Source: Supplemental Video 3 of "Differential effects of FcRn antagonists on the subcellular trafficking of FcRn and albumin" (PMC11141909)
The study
FcRn is a receptor that binds IgG and albumin in acidic endosomes and returns them to the cell surface, sparing them from lysosomal degradation. Drugs that block FcRn are used to lower IgG. The authors compare several antagonists, either full-length antibodies or an engineered Fc fragment, in cultured cells and mice.

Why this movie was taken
It is one of a set of five live recordings, one per treatment (medium only, a wild-type Fc fragment, and three antagonists). According to the supplement's list, this one is ARGX-113, an engineered Fc fragment (efgartigimod analog), at 500 nM, added immediately before imaging. The cells are HEK293 stably expressing human FcRn fused to GFP, with β2 microglobulin. Green is FcRn-GFP, the only channel. Single panel; each frame is a maximum intensity projection of a spinning disk confocal z-stack (40× objective, 0.57 µm steps). Frames are 20 min apart; the printed clock runs from 0 to 940 min. No scale bar is visible in the frames supplied.

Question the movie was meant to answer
Does the amount or distribution of FcRn-GFP in the cells change over about 16 hours with this treatment, and if so, how?

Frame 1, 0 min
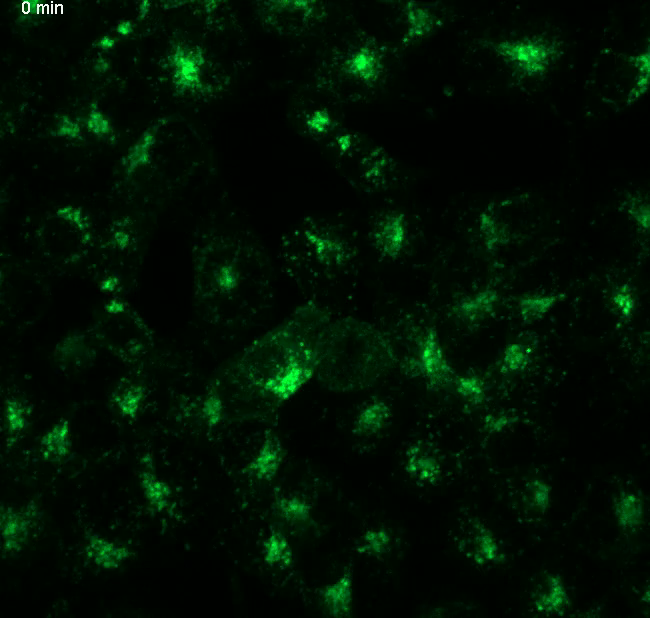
These HEK293 cells keep most of their FcRn-GFP inside, in endosomes rather than at the surface. FcRn, paired with β2 microglobulin, normally binds IgG at the acidic pH of endosomes, carries it back to the plasma membrane and releases it at neutral pH, then is internalised again. ARGX-113 is an Fc engineered to bind FcRn tightly at both acidic and neutral pH, so it should stay on the receptor through the cycle and shut IgG out. The experiment asks whether an occupied receptor still recycles and persists, or is rerouted, for instance to lysosomes, and lost.

With drug only just added, this frame is essentially the baseline. In most cells the receptor sits in one dense juxtanuclear cluster of puncta, often beside a dark oval that is probably the nucleus, with finer puncta scattered outward. That fits a pericentriolar recycling compartment plus peripheral endosomes, though GFP alone cannot separate these from Golgi or late endosomes. Surface signal is faint. Expression varies: one central cell is much brighter and shows its whole outline, while its rounded neighbour has a diffuse haze without a cluster, possibly because it is in mitosis, when endosomes disperse. Small paired clusters elsewhere may mark recently divided daughters.

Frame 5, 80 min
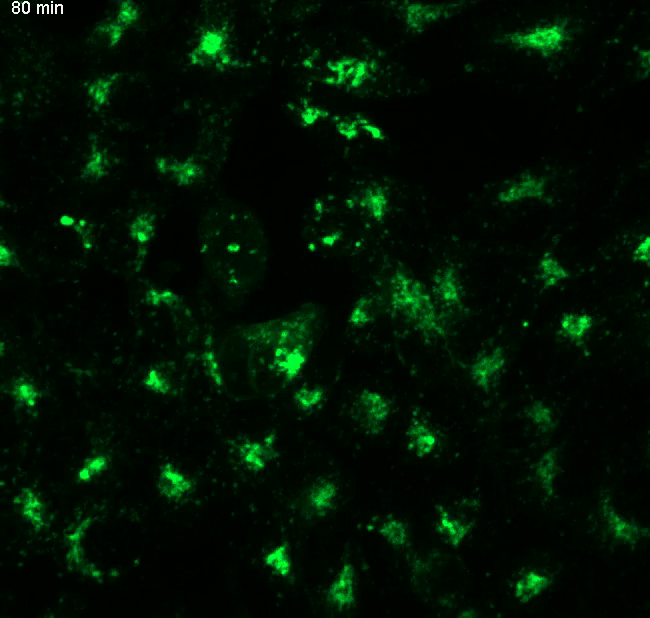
FcRn-GFP is gathering into coarser, brighter endosomes over the first 80 minutes, with no loss of total signal. Many juxtanuclear clusters that were clouds of fine puncta now contain bright bodies, and the share of receptor signal lying in very bright structures rises from about 8% to 20%, building gradually from 20–40 min. Imaging stress is an unlikely cause: in the medium-only and wild-type Fc recordings, taken on the same schedule, that share falls to about 2% as clusters loosen. The coarsening therefore goes with ARGX-113, probably because a dimeric Fc that stays bound at neutral pH holds receptors in endosomes that fuse, enlarge or pack together. GFP alone cannot say whether these are recycling, late or lysosomal compartments.

The hazy round cell beside the brightest one was probably mitotic: by 20 min it is replaced by small separate clusters on either side, which compact by 80 min as two likely daughters rebuild their recycling compartments. Two nearby cells round up by 20 min and scatter their clusters, but their puncta then coalesce into a few large bodies without visible division, so mitosis, delayed mitosis or stress remain possible.

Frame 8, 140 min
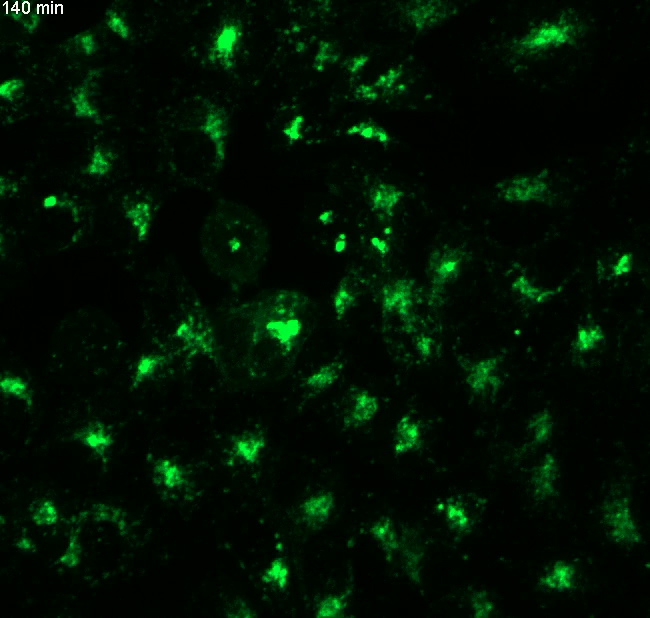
Most cells hold their FcRn-GFP pool steady over this hour: the juxtanuclear clusters persist as the cells shift, and total signal does not fall. Internalisation and recycling are probably still near balance, though GFP alone cannot show turnover. The coarsening slows but is not undone. Some individual clusters look finer again, yet the share of receptor in very bright structures stays near 21%, and their area outside the brightest cell grows by about a tenth. In the medium-only and wild-type Fc recordings such structures have almost vanished by 140 min, so variation between cells does not weaken the case for a drug effect. The brightest cell packs furthest: it draws its receptor into one dense mass by 100 min and keeps it, probably by clustering endosomes near the centrosome.

The cell cycle explains the largest rearrangements. A cell near the upper edge rounds and spreads its puncta by 120 min, then shows separated clusters, consistent with division. One of the two earlier rounded cells also splits its puncta into two groups that coalesce separately, so it probably did divide, contrary to my earlier reading. The other stays round and hazy, suggesting delayed mitosis or stress.

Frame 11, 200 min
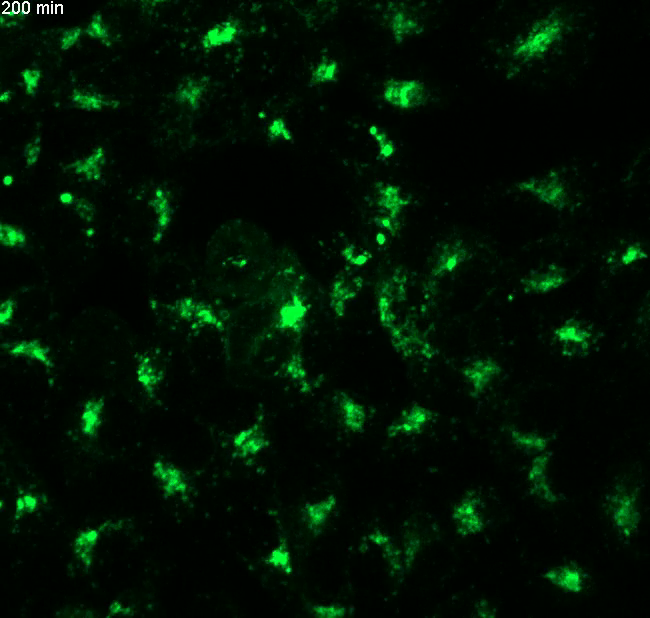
The cells still hold their FcRn-GFP mainly in juxtanuclear endosomes, without obvious loss more than three hours into ARGX-113. Receptor occupancy has evidently not triggered rapid, wholesale degradation, though steady fluorescence could hide balanced synthesis and turnover.

Near the upper edge, the two probable daughters rebuild their recycling compartments: scattered puncta draw into two separate compact clusters, one clearly by 160 min and the other by 200 min. This supports the earlier reading of division, with microtubules probably carrying endosomes back toward each centrosome. A cell right of the brightest one does the reverse, loosening its cluster into a crescent of puncta around a dark oval, probably its nucleus.

The earlier divided pair still carries large, round FcRn-positive bodies, so these last well beyond division; they could be enlarged endosomes or late endosomes/lysosomes. The hazy cell remains round, and its central spot merely stretches into small fragments, making ordinary mitosis less likely and stress or arrest more plausible.

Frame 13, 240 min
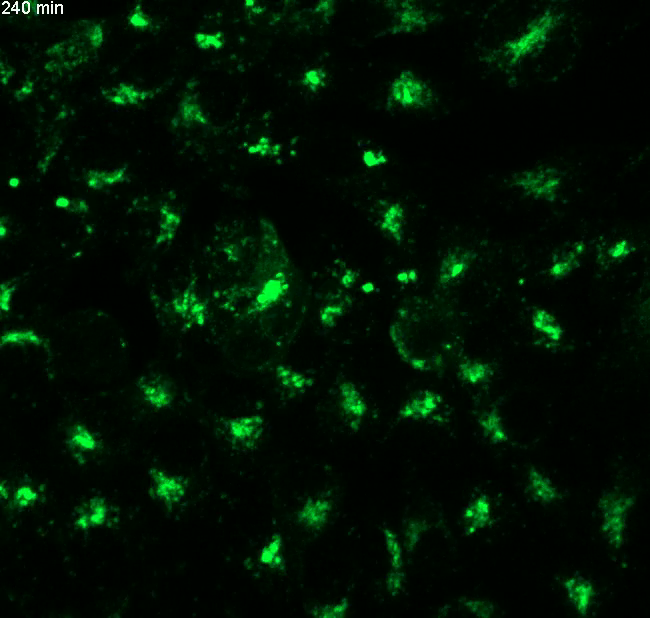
Across the field, the cells keep their FcRn-GFP in juxtanuclear endosomes with no obvious overall loss at four hours, so ARGX-113 still shows no clear net depletion of the receptor here. The notable changes are in individual cells.

The hazy cell that rounded up at 20 min, now beside the brightest one, loses its round outline and central fragments by 220 min, and by 240 min dim puncta reappear across it. It stayed round for about three hours, whereas other dividing cells in this movie go from scattered puncta to two groups within 20–40 min. That fits a mitotic delay or arrest followed by respreading. I see only one outline and no second compact cluster, so it may have left mitosis without dividing, although its bright neighbour overlaps it and could hide a daughter.

The crescent cell thins its puncta into a faint arc around the dark oval, probably because its endosomes disperse, perhaps before mitosis; local receptor loss is also possible. Near the upper-left corner, another cell loosens a compact cluster into a broad cloud between 220 and 240 min. Large round bodies persist, and one cell gathers two into a single dense group, suggesting clustering or fusion rather than rapid degradation.

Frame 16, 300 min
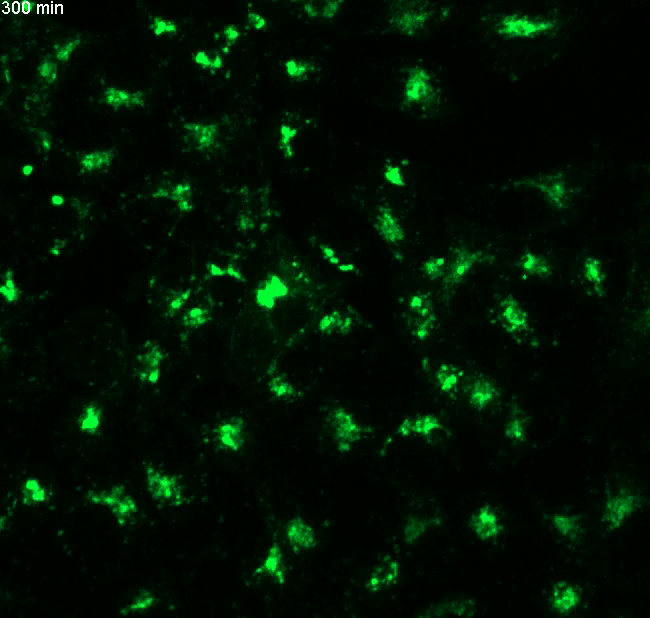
The crescent cell was preparing to divide, so its thin arc reflected endosomes dispersing rather than the receptor loss I had allowed for. The arc breaks up by 260 min, and by 280 min two rounded areas hold scattered FcRn-GFP puncta. By 300 min each has gathered them into a compact group with a few bright bodies. Microtubules regrowing from each centrosome probably collect the endosomes, so each daughter inherits receptor and rebuilds a recycling compartment within about 20 min.

A cell near the upper edge does the same faster: its compact cluster scatters by 280 min and becomes two separate groups by 300 min, consistent with division.

The brightest cell packs its receptor into a denser, lobed mass while its outline fades, perhaps through further clustering or a change in cell shape. One of the paired large bodies gives way to a looser cluster, so these bodies may be reversible. Across the field, FcRn-GFP shows no obvious net loss at five hours, and cells under ARGX-113 still divide.

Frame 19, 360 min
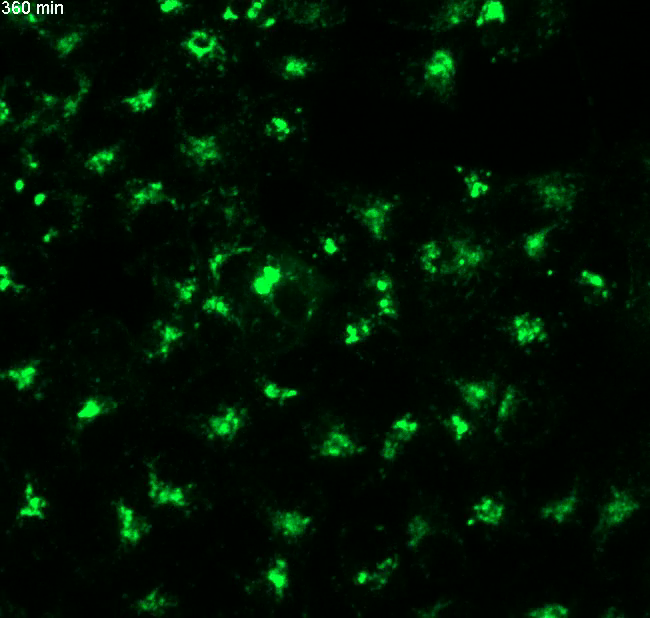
At six hours the cells show no net loss of FcRn-GFP, and several near the brightest cell are packing it into fewer, larger endosomes. The two daughters of the former crescent cell continue past the initial regrouping: in one, a loose string of puncta resolves by 320 min into two compact groups that become bright round bodies, while the other concentrates its receptor toward one side. A neighbour gathers three short bodies into one by 320 min and keeps it. Nearby a cell disperses its compartment, so each cell keeps its own timing, but the trend is general: outside the brightest cell, very bright structures cover about six times their starting area, whereas they have almost disappeared by six hours in medium only and with wild-type Fc. Clustering or fusion under ARGX-113 would explain this.

The brightest cell keeps its dense lobed mass, and a faint rim around the adjacent dark oval reappears by 320 min. This places the mass beside the nucleus; the rim may be receptor in the ER or nuclear envelope. Near the upper edge, one cell, probably a daughter of the division there at 280–300 min, curves its cluster at 320 min and closes it into a ring by 340 min, perhaps endosomes surrounding the centrosomal region or a vacuole.

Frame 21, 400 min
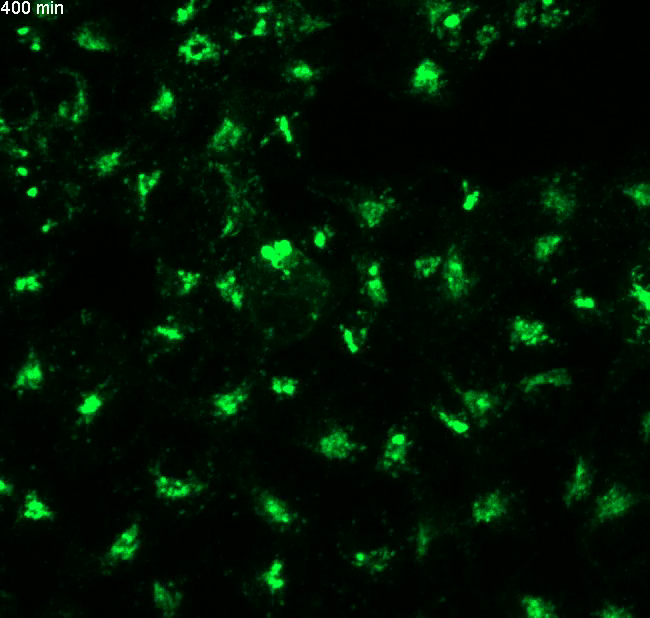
The brightest cell loosens its FcRn-GFP mass into several large, rounded bodies: the two-lobed mass has separate lobes by 380 min and stays multilobed at 400 min, with smaller bodies beside it. This corrects my picture of one dense mass; it is better read as a cluster of enlarged endosomes or late endosomes/lysosomes, bright enough to blur together. Faint signal and scattered puncta also reveal more of this cell's outline.

Elsewhere cells mostly reshape their compartments. Several draw puncta into short rods, probably along microtubules or as the cells change shape. Toward the lower right, one cell stretches its cluster into an arc by 380 min, then thickens it again by 400 min without dividing, so a crescent alone does not predict mitosis. The ring near the upper edge persists but widens, suggesting endosomes around a lasting central region.

Total receptor shows no obvious loss; the bright cell at the right edge may simply be entering view.

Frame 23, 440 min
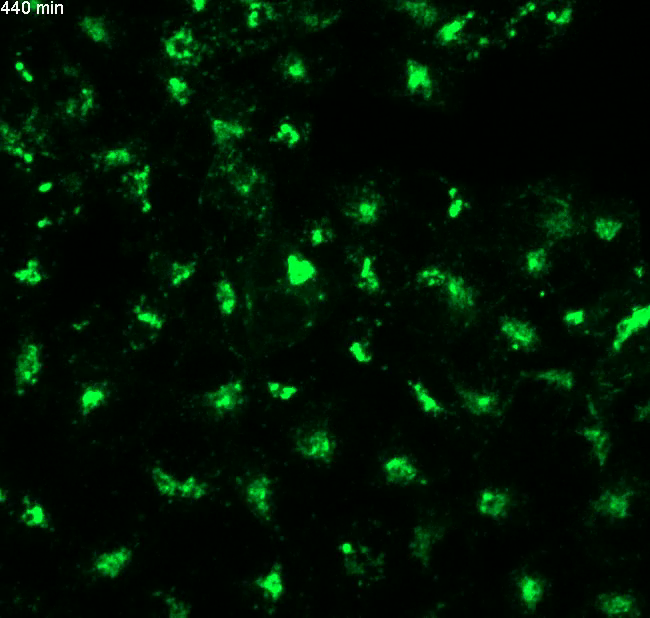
The cells keep reorganising FcRn-GFP among endosomes rather than visibly losing it, more than seven hours into ARGX-113. The brightest cell draws its separate lobes back into one dense juxtanuclear mass, becoming irregular by 420 min and compact by 440 min. This supports the reading of large endosomes that pack together and loosen again, though bright signal could hide boundaries between them.

Several smaller compartments also remodel reversibly. Below and to the right of the brightest cell, one cell's large round body blends back into a coarse cluster by 420 min; nearby, another breaks its rod into round bodies and puncta, then realigns it by 440 min. Movement along microtubules, with some fusion and fission, would fit.

A lower-right cell arranges its cluster around a small dark centre, so rings are not unique to the upper cell. A lower-left cell separates its arc into two adjoining groups without clear rounding, so division is unproven. The right-edge cell moves further into view, supporting entry rather than a local rise in receptor.

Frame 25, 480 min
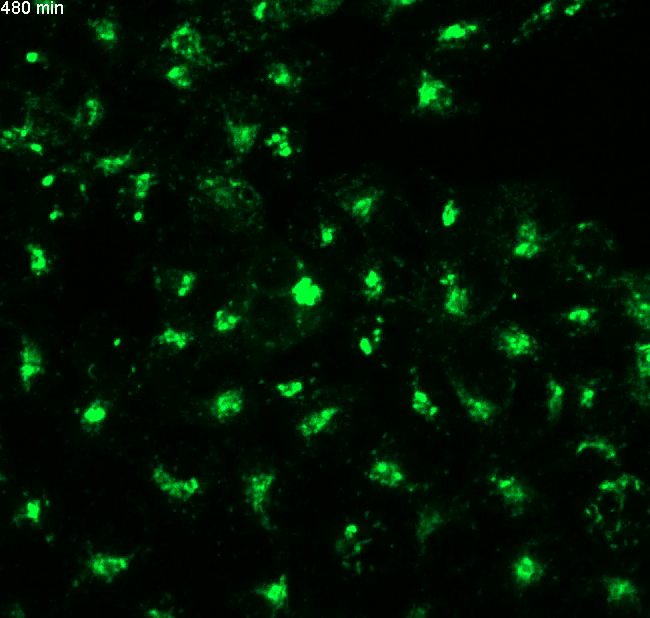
At eight hours, several cells are dispersing FcRn-GFP endosomes rather than losing receptor. Near the lower right, a compartment still clustered at 460 min opens by 480 min into short strings and puncta around a dark area. Near the upper right, another thins earlier, leaving a faint ring around a dark oval, probably the nucleus. Both resemble the crescent cell before mitosis, but neither has visibly divided.

The bright right-edge cell breaks up its rod by 460 min and shows two groups by 480 min; division is possible, although the frame edge cuts it off.

Elsewhere the remodelling is local. Above the brightest cell, a hooked structure resolves into separate round bodies, so endosomes were probably packed together or underwent fission. The lower-right ring I noted has disappeared by 460 min, making a stable vacuole unlikely there. The brightest cell keeps its mass, now lobed again, between two dark ovals, suggesting two nuclei or overlapping cells. ARGX-113 still causes no obvious net receptor loss.

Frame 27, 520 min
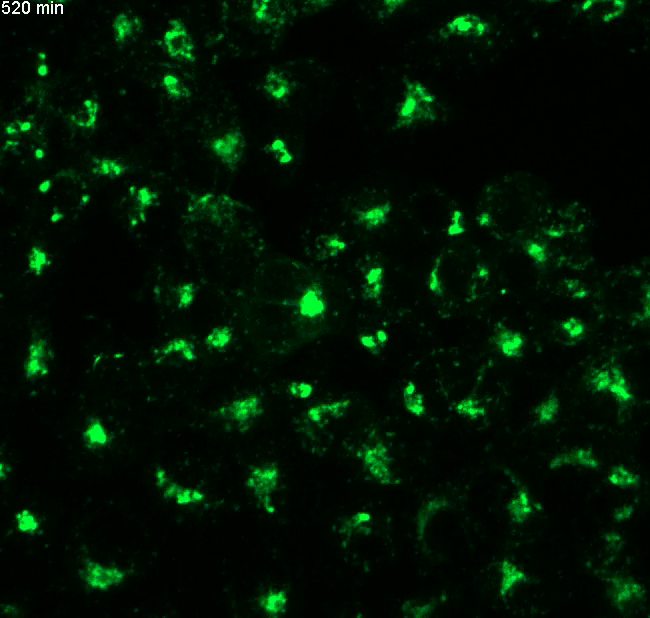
The two cells that dispersed FcRn-GFP by 480 min now show signs of division, consistent with premitotic scattering rather than receptor loss. Near the upper right, the faint ring becomes two separate compact groups by 500 min, although both loosen by 520 min, so their recycling compartments are not yet settled. Near the lower right, the strings resolve into separate groups by 500 min. One is compact by 520 min while the material below it remains scattered, probably two daughters reassembling at different rates.

Right of the brightest cell, another compartment extends a thin, straight strand by 500 min, then lies as an arc and a looser group on opposite sides of a dark oval, probably the nucleus. Endosomes aligned on microtubules, or following separating centrosomes before mitosis, could explain this.

Elsewhere, cells retain juxtanuclear clusters, and small puncta coalesce into large bodies in a few. Receptor is redistributed, without obvious field-wide loss under ARGX-113.

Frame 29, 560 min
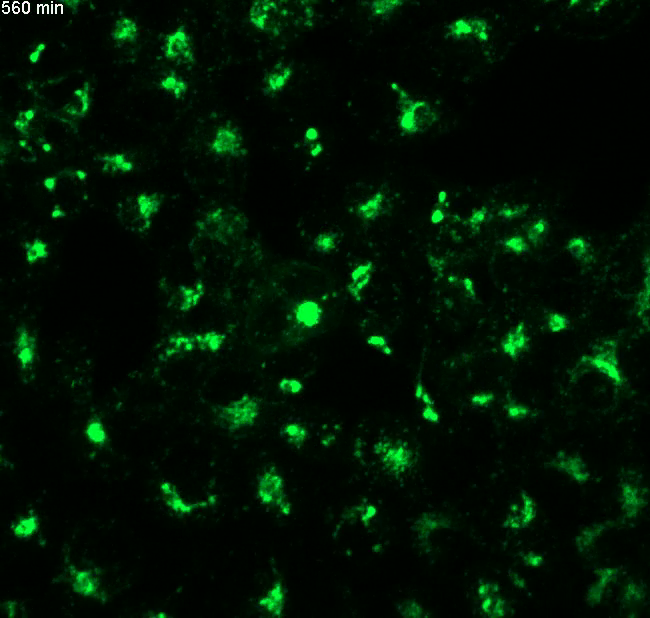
The cell right of the brightest one was probably preparing to divide. Its arc and opposing group of FcRn-GFP endosomes fade and break up by 540 min, and by 560 min scattered puncta and two small, uneven groups occupy the area. That favours my centrosome-separation explanation, though two daughters are not yet distinct. Near the upper right, a faint, rounded cell gives way to puncta that collect into small groups by 560 min, again suggesting mitotic exit. Toward the lower right, another compartment narrows to a rod, then is replaced by separated groups, a possible division.

Other cells reshape without evident division. The brightest cell condenses its lobed mass into a nearly round body, by tighter packing or fusion. An isolated upper cell curves its receptor around a dark centre, perhaps a vacuole, and extends a beaded strand. Below the brightest cell, one pool draws into a chain with a thin tail, perhaps along microtubules.

Beyond nine hours of ARGX-113, receptor still shows no obvious field-wide loss.

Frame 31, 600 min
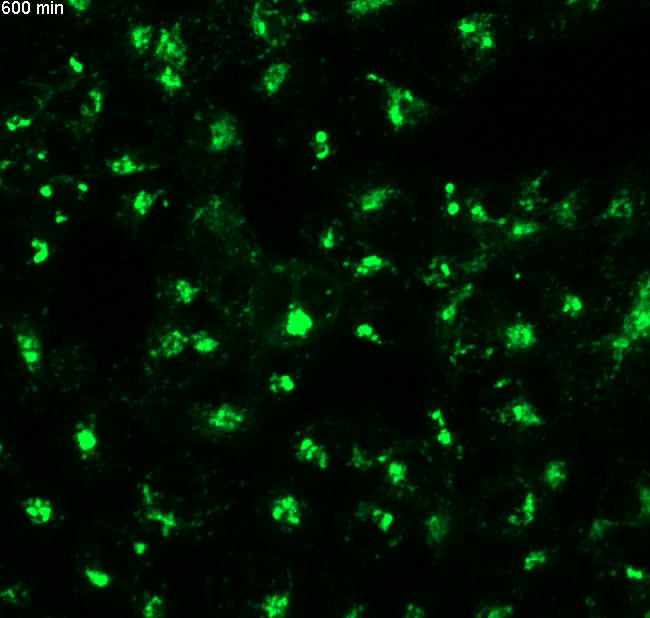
Cells are still reshaping their FcRn-GFP endosomes at ten hours under ARGX-113, again without obvious field-wide loss. Right of the brightest cell, the scattered puncta regather into a cluster by 580 min, and by 600 min two main groups lie one below the other with loose puncta beneath. This fits mitotic exit, though neighbouring cells blur which puncta belong to each daughter.

Below the brightest cell, a cluster and its outlying puncta join into a string by 580 min, then pack into coarse bodies, probably by microtubule transport with some fusion. Next to it, a broad cloud becomes one compact cluster and a fainter group. The brightest cell's round body turns irregular, with a strand toward the gap between two dark ovals, so its condensation was temporary.

Bordering the cell-free area at upper right, compartments shift outward and loosen, probably as cells spread. The brighter right edge may reflect cell movement into view rather than new receptor.

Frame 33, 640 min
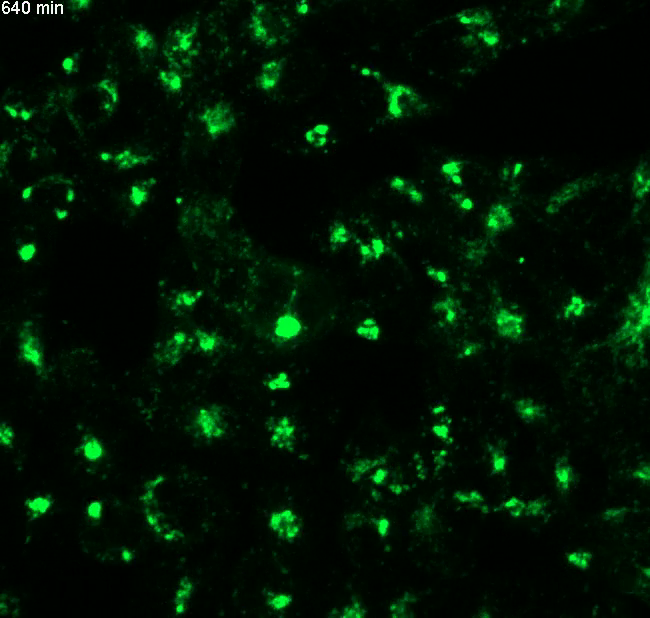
Individual cells keep rearranging FcRn-GFP endosomes, still without obvious field-wide loss after more than ten hours of ARGX-113. Toward the lower right, one compartment gives way to an elongated group and a compact one by 620 min, and these lie farther apart by 640 min. Below it, a cluster stretches into a string and then forms two groups. Division or premitotic centrosome separation could explain either, but cell boundaries are not visible.

At lower left, a cell spreads its receptor into a long beaded crescent around a dark oval, probably its nucleus; mitosis may follow, though an earlier crescent resolved without it. Right of the brightest cell, the two groups remain separate, with the lower more compact by 640 min, supporting mitotic exit.

The brightest cell rounds up its mass again and keeps a strand, perhaps endosomes along microtubules. Below it, the coarse bodies I noted at 600 min loosen into a cluster of smaller puncta, so that packing was reversible.

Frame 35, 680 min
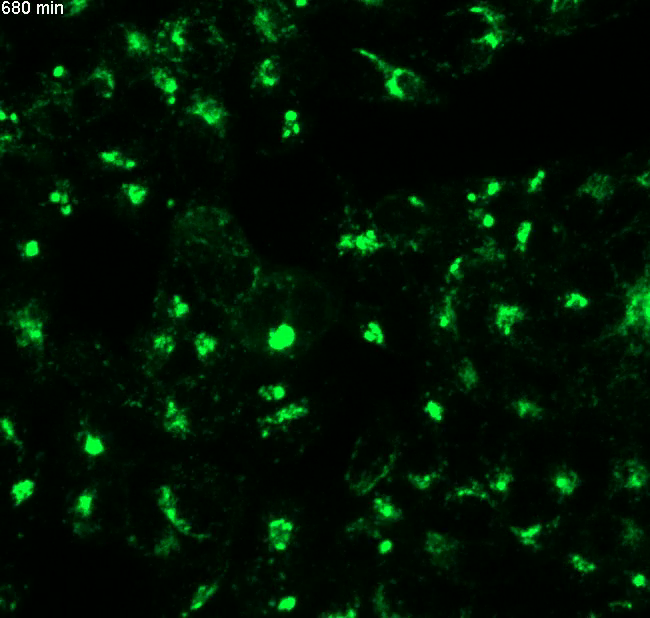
More than eleven hours into ARGX-113, the cells mainly stretch and regather their FcRn-GFP endosomes, still without obvious field-wide loss. At lower left, the crescent cell draws its beads into a straighter, denser band along one side of the nucleus instead of scattering them, so mitosis has not followed; a fainter pool below may belong to a neighbour. Below the brightest cell, a cluster opens into an arc by 660 min, then packs into a band, probably along microtubules.

Toward the lower right, the elongated and compact groups keep moving apart, which favours two daughters. The two groups formed from the string beneath them behave differently: a beaded strand joins them at 660 min and is gone by 680 min. Endosomes crossing the neck between two daughters, or one stretched compartment breaking in two, would fit. To their left, another cell spreads receptor into fine strands around a dark oval, perhaps before mitosis.

The isolated upper cell joins its beaded strand into a continuous process and keeps its ring. The brightest cell retains its round mass, but its strand fades, consistent with a transient track.

